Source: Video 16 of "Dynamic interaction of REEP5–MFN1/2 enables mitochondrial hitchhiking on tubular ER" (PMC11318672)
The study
The authors use live imaging of cultured cells to ask how an endoplasmic reticulum (ER) tubule-shaping protein, REEP5, and the mitofusins MFN1 and MFN2 relate to the behaviour of mitochondria.

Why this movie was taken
It tests the effect of locking REEP5 and MFN2 together. Two live U2OS (human) cells express FRB-mEmerald-REEP5, FKBP-HaloTag-MFN2 and mito-RFP. Rapamycin joins FRB to FKBP, forcing irreversible binding of the two proteins. Left: DMSO, the negative control. Right: 20 nM rapamycin. Only mito-RFP, which labels mitochondria, is shown (gray); the REEP5 and MFN2 tags are not displayed. Dashed boxes, the same size in both cells, mark the regions repeatedly photobleached with a 405 nm laser, with one round of bleaching after each captured frame. Laser-scanning confocal, one frame every 0.9 s; the printed clock runs from 0.00 to 17.10 s. Scale bars 5 µm.

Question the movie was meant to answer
How does the mito-RFP signal inside and outside the bleached box change over time, and does this differ between DMSO and rapamycin?

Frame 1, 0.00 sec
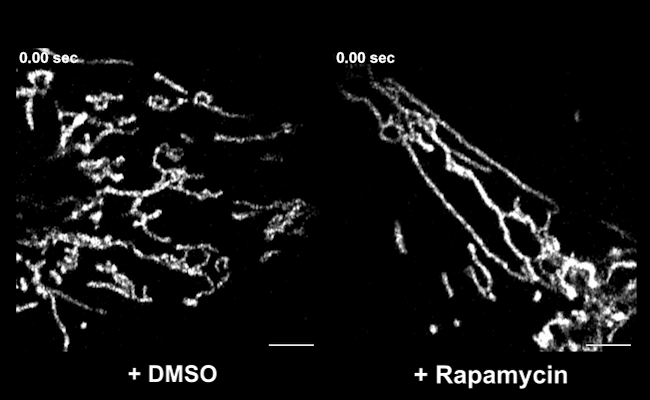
Mitochondria in these two U2OS cells are membrane-bound tubules that constantly fuse and divide. MFN1 and MFN2 join outer membranes, after which OPA1 joins the inner ones, so that fused neighbours share a matrix. ER tubules, curved by proteins such as REEP5, contact mitochondria and in other work mark many sites of fission and fusion. Rapamycin here locks REEP5 to MFN2, probably tethering ER to mitochondria.

Repeated bleaching asks how far each matrix extends. Mito-RFP, presumably free in the matrix, should diffuse through a continuous lumen in seconds, so bleaching one spot would drain everything connected to it and spare separate mitochondria. Tubules that merely touch or cross would not share the loss.

At 0 s, before the first bleach, mito-RFP fills mitochondria inside and outside the future target areas. The DMSO cell holds many separate short tubules, small rings and a few branched assemblies. In the rapamycin cell, long tubules run side by side along an apparent cell extension, join at apparent branch points and merge into a dense mass at one end, with a few isolated fragments beside them. This suggests greater connectivity, but cell shape could also align mitochondria this way, and one cell per condition cannot separate the two.

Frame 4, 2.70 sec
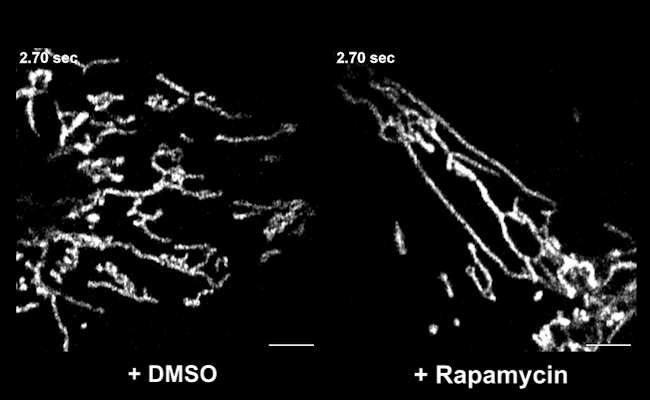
Neither matrix pool has been measurably drained yet. Mito-RFP stays about as strong in the DMSO cell's separate tubules as in the rapamycin cell's long tubules and dense mass, with no local dark patch and no dimming spreading along connected mitochondria. No dashed box is visible, so targeted bleaching probably has not begun; very weak early rounds would be the alternative. These seconds therefore serve as a baseline: ordinary imaging causes little loss, so a later, larger fall could be attributed to the 405 nm laser. They do not yet test connectivity.

The organelles mostly keep their layout and only bend and shift, probably through cytoskeletal pulling and thermal motion. One DMSO ring, which carries a tubular tail, opens into an arc by 2.7 s; this could be fission, or one side of a loop sliding off the other, and without matrix exchange shape alone cannot decide. In the rapamycin cell, a thin side branch already touches the thick central tubule at its bend from the first frame. The bend sharpens, and the branch's free tip advances by roughly 1 µm, still clear of the neighbouring outer tubule.

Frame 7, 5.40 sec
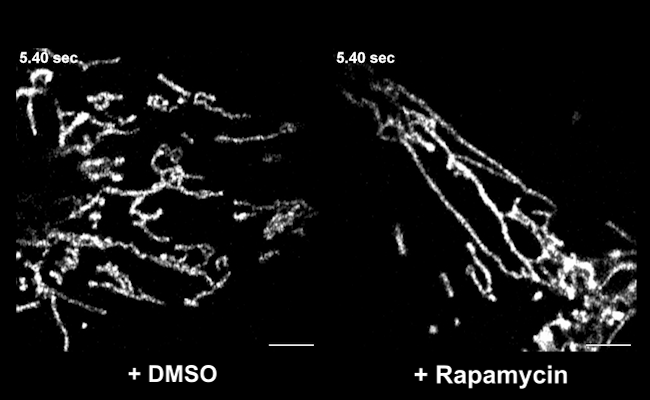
The matrix pools still show no selective loss in either cell. Mito-RFP stays strong along the rapamycin cell's long tubules and dense mass and in the DMSO cell's separate tubules, and no dashed box has appeared. The baseline therefore extends to 5.4 s, and the connectivity test has probably not begun.

In the rapamycin cell, the thin side branch that leaves the bend of the central tubule brings its tip up to the long outer tubule. A gap separates them at 2.7 s, the tip reaches the outer tubule by about 4.5 s, and the two remain together at 5.4 s. Microtubule motors or a moving ER tubule could pull a tip this far in seconds. This could be MFN-mediated docking or fusion, but the two tubules may simply overlap, because both already carry mito-RFP and mixing would be invisible.

The DMSO mitochondria mainly bend in place. Continuity across the new contact could be tested if bleaching later drains one tubule and the other dims too.

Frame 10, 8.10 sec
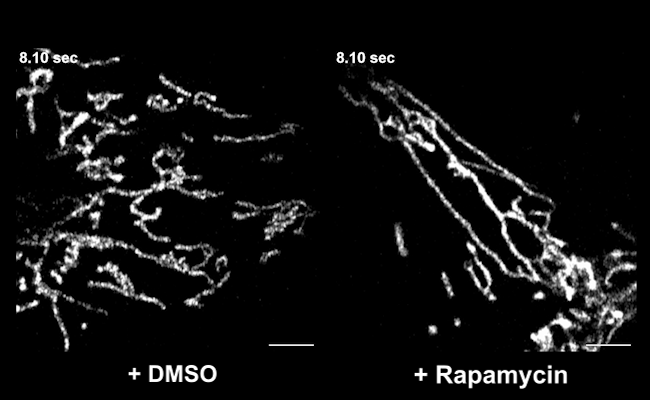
Mito-RFP still shows no local loss in either cell, and no dashed box has appeared, so the pre-bleach baseline probably reaches 8.1 s. The DMSO cell as a whole is about 5% dimmer than at the start, without any one region standing out. That fits ordinary imaging loss or focus better than drainage of a connected matrix.

In the rapamycin cell, the thin branch stays with the long outer tubule throughout, now about 3.6 s after first contact. Their meeting point moves back toward the branch's base by roughly a micrometre, mostly by 6.3 s, and then holds. The outer tubule becomes about 20% brighter just beyond the meeting point, so tip contact has probably become a short side-by-side stretch. A brief crossing is therefore less likely. Outer-membrane docking or two tubules pulled onto a shared track could explain this, and matrix fusion remains untested.

Elsewhere, the rapamycin cell's long tubules keep their layout while the dense mass reshuffles slightly, and DMSO mitochondria flex in place. This stability means few rearrangements are altering the paths available for matrix exchange before bleaching.

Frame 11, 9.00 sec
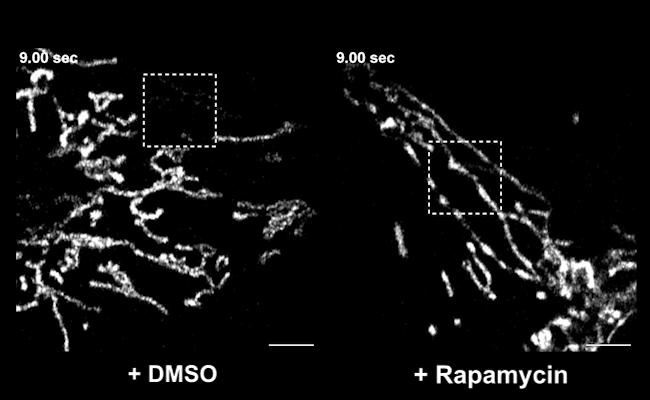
The first bleach now separates matrix pools, confirming that frames through 8.1 s were baseline. In the DMSO cell, about 95% of mito-RFP inside the box is lost. The opened ring lies in the box, and its tail empties with it for nearly 4 µm beyond the edge, so ring and tail share one small matrix. A second tubule, whose tip only reaches the box edge, still keeps its signal, as do other neighbours; stray light therefore cannot explain the tail's loss.

The rapamycin cell's targeted tubules keep about half their mito-RFP, while stretches within a few micrometres outside the box drop to roughly 60% on both sides and more distant ones lose less. Isolated fragments stay bright. Exchange with a large connected matrix probably spreads the loss, although clipping in the brightest tubules hides some of it.

The long tubule opposite the outer one becomes bright beads separated by dim spans, even well beyond the box, and a far-end ring swells into a bright clump. This resembles pearling, probably from laser-induced stress, with matrix squeezed into swellings; it need not mean fission. The thin branch fades more than the outer tubule it touches, weakening the case for open matrix continuity there.

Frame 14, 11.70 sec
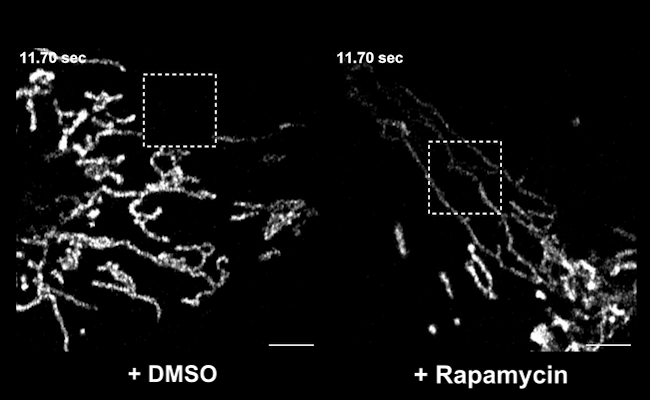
Repeated bleaching now drains one large shared matrix pool in the rapamycin cell. Mito-RFP falls round by round along the long tubules, both in the box and several micrometres beyond it, and the near part of the dense mass dims to about 60%, while isolated fragments beside the tubules stay bright. By 11.7 s loss is greatest in the box and in the far-end tubules, each down to under a fifth. The central tubule stays brighter on the side facing the mass, probably because unbleached protein flows in from that reservoir.

The pearled tubule is continuous again by 9.9 s, though still uneven, and close to its former outline by 10.8 s, supporting reversible pearling rather than fission. The far-end ring that had swollen into a clump dims and reopens as thin tubules around a gap by 10.8 s, probably as it relaxes and its matrix drains.

In the DMSO cell, the box is empty and the second tubule, touched only at its tip, now begins to fade along its length, while neighbours hold their signal. Its matrix is therefore also mobile, but its pool is small. A clump at its distal end separates from it by a gap and fades less. The thin branch's continuity remains unresolved, since both it and the outer tubule are now dim.

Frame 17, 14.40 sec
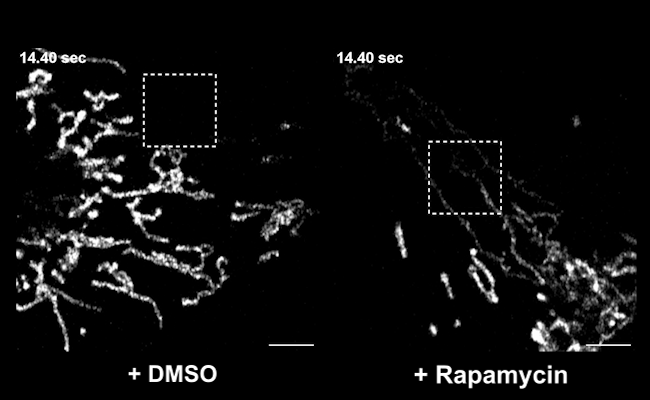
The rapamycin cell's connected matrix keeps losing mito-RFP, and depletion now crosses much of the dense mass in a gradient: about a quarter of the starting signal remains within 4 µm of the box and a little over half beyond 12 µm. Far-end tubules have almost vanished, cut off from unbleached protein by the box, whereas the central tubule stays visible on the mass-facing side, where diffusion probably still resupplies it. The mass fades unevenly, with a bright curved tubule and a clump at its edge persisting, so it probably contains separate or poorly connected matrices; focus shifts could add to this.

Contact alone does not share the loss: a small ring-shaped mitochondrion lying against the draining tubule stays bright. With the isolated fragments, which keep nearly all their signal, it argues against general imaging loss. One short far-end segment beside the ring that had swollen outlasts its neighbours, perhaps because a constriction or fission isolates it.

In the DMSO cell, the second tubule is almost emptied by 13.5 s. Its detached-looking distal clump persists, perhaps cut off from the draining lumen, while mitochondria bordering the box stay bright. The tubule's accessible pool was therefore small and is nearly exhausted.

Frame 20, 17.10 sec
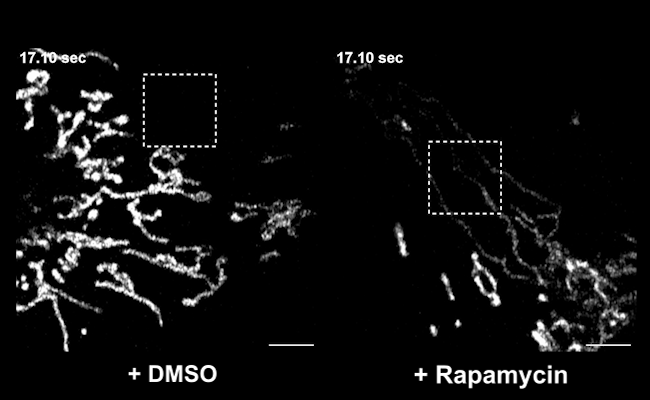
The rapamycin cell's connected matrix keeps draining, but more slowly. By 17.1 s the dense mass is dimmer, including tubules at its outer edge, while thin tubules still cross the box and carry a weak signal. Mito-RFP probably keeps diffusing in from the shrinking reservoir between bleaching rounds. The outer tubule even becomes easier to trace between box and mass; the whole mass brightens briefly at 16.2 s and dims again, so a focus shift is likelier than resupply alone. The adjacent ring-shaped mitochondrion and isolated fragments stay bright, so their matrices remain separate; the clump at the mass's edge keeps about three quarters of its signal and is at most poorly connected.

In the DMSO cell, the box stays empty and nothing refills it, while the looped mitochondrion bordering it and most others keep their signal and layout. The two small pools the laser reached are exhausted.

Over roughly 8 s of bleaching, loss stays local with DMSO but travels far with rapamycin. This fits REEP5–MFN2 locking promoting a more connected network, probably built before recording began. One cell each, with different shapes and sampled regions, cannot prove that or show whether more fusion or less fission caused it.

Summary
Mitochondrial tubules joined by outer- and inner-membrane fusion share a matrix, so mito-RFP, presumably free in it, can diffuse between them. From 0 to 8.1 s, before visible bleaching, the DMSO cell holds mostly short tubules, rings and a few branched assemblies. The rapamycin cell holds long, branching tubules that run into a dense mass.

At 9.0 s the first bleach empties the DMSO target together with a tail leaving it. A second tubule, touched only at its tip, fades from 9.9 s and is nearly exhausted by 13.5 s, while neighbours stay bright. The rapamycin cell's targeted tubules initially keep about half their signal; one pearls into beads and is continuous again by 9.9 s, and a far-end ring swells and reopens by 10.8 s. Loss spreads along connected tubules on both sides of the box and by 14.4 s grades across the mass, from about a quarter of the signal left near the box to just over half beyond 12 µm. Far-end tubules fade most, probably because the box cuts them off from the mass, which still resupplies the near side. At 17.1 s weak signal still crosses the box, while isolated fragments and an adjacent ring remain bright.

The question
Inside the box, mito-RFP falls to about 4% in one round with DMSO but over several rounds with rapamycin (about 50%, then under 20% by 11.7 s). Outside it, DMSO loss is confined to two small tubules that reach the box, whereas rapamycin loss extends through the long tubules and into the dense mass. Frames at 5.4, 9.0, 11.7 and 17.1 s show this. Bright unconnected mitochondria argue against general photobleaching.

The movie clearly answers the descriptive question for these two cells, but only partly supports REEP5–MFN2 locking as the cause. In the study's companion REEP5–MFN1 movie, loss again spreads farther with rapamycin, but both boxes empty in the first round, so spread outside the box is the more consistent difference. Cell shape and targeted mitochondrial mass differ here, and rapamycin also inhibits mTORC1: mTOR inhibition is reported to elongate and branch mitochondria [PMC9120037], though rapamycin fragments them in cardiomyocytes [PMC12125784]. Replicates and rapamycin with non-binding constructs are needed.

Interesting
1. One rapamycin-cell tubule beads at 9.0 s, even beyond the box, while a far-end ring swells; the tubule is continuous by 9.9 s and the ring reopens by 10.8 s. This is probably reversible pearling from laser stress, perhaps through tension, calcium or osmotic change. Laser exposure of dye-stained fibroblasts causes reversible pearling [PMC11853634], and calcium entry can do so within seconds [PMC13627768]. Confidence in the shape change is high; in its cause, low. Outer-membrane and calcium markers at faster frame rates, across laser doses, could test it.

2. A ring-shaped mitochondrion beside the draining tubule keeps its signal to 17.1 s. Close contact therefore does not ensure matrix sharing; it may be unfused, or fused only at the outer membrane. Confidence that exchange is little or absent is high. Outer-membrane and matrix photoactivation, with electron tomography, could separate these.

3. A thin branch reaches the outer tubule by about 4.5 s and stays, yet at 9.0 s keeps only about a third of its signal against nearly two thirds in the outer tubule. It may be docked without open matrix continuity, or share a microtubule or ER track. Confidence is low, because both soon dim. Photoactivating one tubule while imaging ER and microtubules would test this.

